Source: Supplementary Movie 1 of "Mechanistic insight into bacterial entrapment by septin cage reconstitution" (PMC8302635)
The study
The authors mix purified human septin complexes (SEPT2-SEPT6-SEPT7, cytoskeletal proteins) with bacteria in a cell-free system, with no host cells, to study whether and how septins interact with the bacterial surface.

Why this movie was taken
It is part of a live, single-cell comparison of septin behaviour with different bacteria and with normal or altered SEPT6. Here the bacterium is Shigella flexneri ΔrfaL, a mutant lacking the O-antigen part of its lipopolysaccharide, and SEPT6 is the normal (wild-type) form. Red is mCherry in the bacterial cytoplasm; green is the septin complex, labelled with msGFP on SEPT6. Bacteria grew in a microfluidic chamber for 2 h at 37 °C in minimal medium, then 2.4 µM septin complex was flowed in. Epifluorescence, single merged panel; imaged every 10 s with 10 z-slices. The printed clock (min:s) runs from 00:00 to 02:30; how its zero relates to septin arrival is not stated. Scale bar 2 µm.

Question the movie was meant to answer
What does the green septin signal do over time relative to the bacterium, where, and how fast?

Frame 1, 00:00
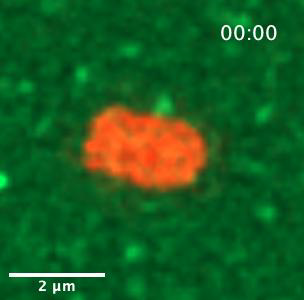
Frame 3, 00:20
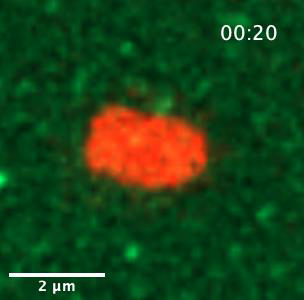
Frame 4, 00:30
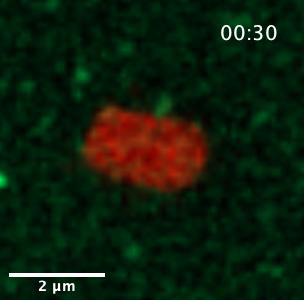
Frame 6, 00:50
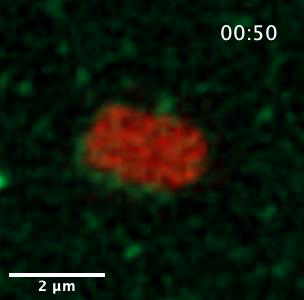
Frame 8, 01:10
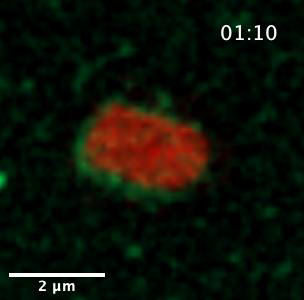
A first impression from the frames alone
Septins wait, then coat quickly and level off, although the pool was present from the start. Septin-msGFP surrounds the cell at 00:00. A rim is convincing only at 00:50, roughly doubles by 01:10, gains strongly to 01:50 and then levels off. Rim growth does not follow the surrounding haze, which is strongest before coating and low when coating begins. Background gives 2.4 µM septin. With ordinary protein diffusion, that pool should supply a micrometre-sized cell with enough complexes for a layer far faster than a minute (order-of-magnitude inference, not measured). Attachment or assembly is therefore probably limiting: sparse binding first, then cooperative recruitment by bound septins. A slow chemical step, such as complexes working through the LPS core, could give the same delay. The unknown arrival time and unstable display level weaken the lag more than the sigmoidal rise.

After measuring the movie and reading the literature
Septins pause before coating one bacterium
In this one clip, green septin signal is already around the bacterium but no rim can be detected for about 30 seconds, after which a coat builds up over roughly a minute; the authors already state such a delay and plot the levelling-off, and the clip cannot show whether bound septins recruit more septins.

The tests that would decide the mechanism, raw intensities, an arrival marker and a dose series, cannot be run on these display movies. What follows concerns one cell with wild-type septin and two with helix-less septin.

Purified septins are flowed over Shigella lacking O-antigen. The first reader saw septins around the cell, a wait, fast coating and a plateau, and proposed slow attachment followed by cooperative recruitment.

The wait is real as a contrast. In 3 of 3 opening frames the rim cannot be told from background; it is borderline at 00:30, detectable at 00:40 and obvious at 00:50. Fixed specks lose about a third of their contrast while the haze loses 90%, so the haze is mainly additive. It is still not a concentration: red brightness jumps between frames 3 and 4, and Fig. 5b prints the same 0:00 image on a dark background.

The plateau and the sigmoid are undecided. Three late frames are clipped to black. Dropping them and scaling by specks favours levelling; a smoother correction favours a straight climb. A delay followed by a steady ramp is never beaten by a sigmoid in this clip, but sigmoid and exponential trade places with the correction used.

Other movies give limited help. In Movie 3 the septin front crosses the field in 20-30 s and 2 of 2 measured E. coli gain no rim. Specks arrive before the front, so they do not prove that the pool is present. In Movie 4, 2 of 2 cells are delayed, with half-times near 110 and 170 s. That favours surface attachment or assembly over arrival, as does the species difference in Fig. 5c. But one cell is cut by the frame and nearly saturated, and the other is still rising. A diffusion estimate agrees only under assumed values.

Cooperativity is untested. The central Movie 4 cell slightly prefers a sigmoid to an exponential, the saturated one the reverse. The rebuttal's dose comparison is an endpoint. Slow passage through the LPS core would look the same.

The paper already reports the main facts: Methods state a lag between arrival and first recruitment and remove it with a per-cell t0, and Fig. 5c plots rise and plateau for 38 cells. Sigmoidal septin coverage with proposed templating is known on mica. The straighter-than-exponential wild-type median in Fig. 5c is an eye reading and needs the source data. The delay is sound; its cause is unknown and its novelty low.

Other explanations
1. Supply still settling (late or pulsed arrival, loss to walls and specks), about 20%. For: haze falls before the rim starts; in Movie 3 specks appear 30-40 s before the haze front, so specks do not prove the bulk has arrived; steady deposition fits a constant supply. Against: the 2-cell difference in Movie 4 and species difference in Fig. 5c.
2. Display or detection artefact as the whole lag, about 15%. For: unstable red and black level, clipping, dark 0:00 panel in Fig. 5b. Against: local subtraction cancels additive haze, and speck contrast is highest in frames 1-3, when the rim is undetected.
3. Cooperative nucleation (the reader's choice), about 20%, inside the attachment-limited class. For: delay then rise; the logistic beats the delayed exponential in two of four versions for Movie 1 and slightly for the central Movie 4 cell (ramp 87.4, logistic 89.4, delayed exponential 90.9); septin coverage is sigmoidal on mica. Against: the ramp is never beaten by the logistic in Movie 1; no spreading from seeds is resolved; the corner Movie 4 cell prefers a delayed exponential (138 against 156), although display saturation bends that curve and weakens this test. In the rebuttal a 5-fold lower dose took positive cells from about 60% to 30%: an endpoint, no sign of steepness, not a lag test.
4. Slow passage through the LPS core, same class, about 15%: untested here.

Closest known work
Nearest: PMC8302635 (source, opened): same cell; states the arrival-to-recruitment lag, plots rise and plateau. Left as new: nothing in the observation itself; only the unproven mechanism and curve shape.
PMC7545167 (opened): yeast septins on mica by high-speed AFM; sigmoidal surface coverage, complete in about 3 min in one condition, growth rate peaking at about 80 s, with filament templating proposed. Differs: inert surface, 60 nM, other salt, no bacteria.
PMC8099429 (passages): fly septins on charged bilayers; rapid adsorption, self-limiting film. Differs: flat lipid; no lag in passages read.
PMC7314798 (passages): GBP1, a different LPS-binding coat, often within 30 s of vacuole rupture in cells.
PMC13732209 (passages): septins on Shigella rfaC; no coating kinetics in passages read.
PMC13143081 (abstract only): simulated cooperation of septin helices.

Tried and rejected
Haze drop as gain loss alone: rejected, specks lose about a third of contrast while haze loses 90%. Rim hidden in frames 1-3: nothing above the patch null. Spreading from one seed: not seen, sectors rise together at 10 s sampling. Drift: centroid within about 3 px, size steady. E. coli rim measure: local contrast negative (-1 to -6) from septin arrival on in 2 of 2 cells, masks placed by eye. Movie 2 for a lag: clipped to black. Logistic as proof of cooperativity: rejected, because its rank depends on the correction and a ramp always does at least as well in Movie 1. Corner cell of Movie 4 as disproof of cooperativity: downgraded, near display saturation. A secure plateau, or a secure absence of one: both rejected.

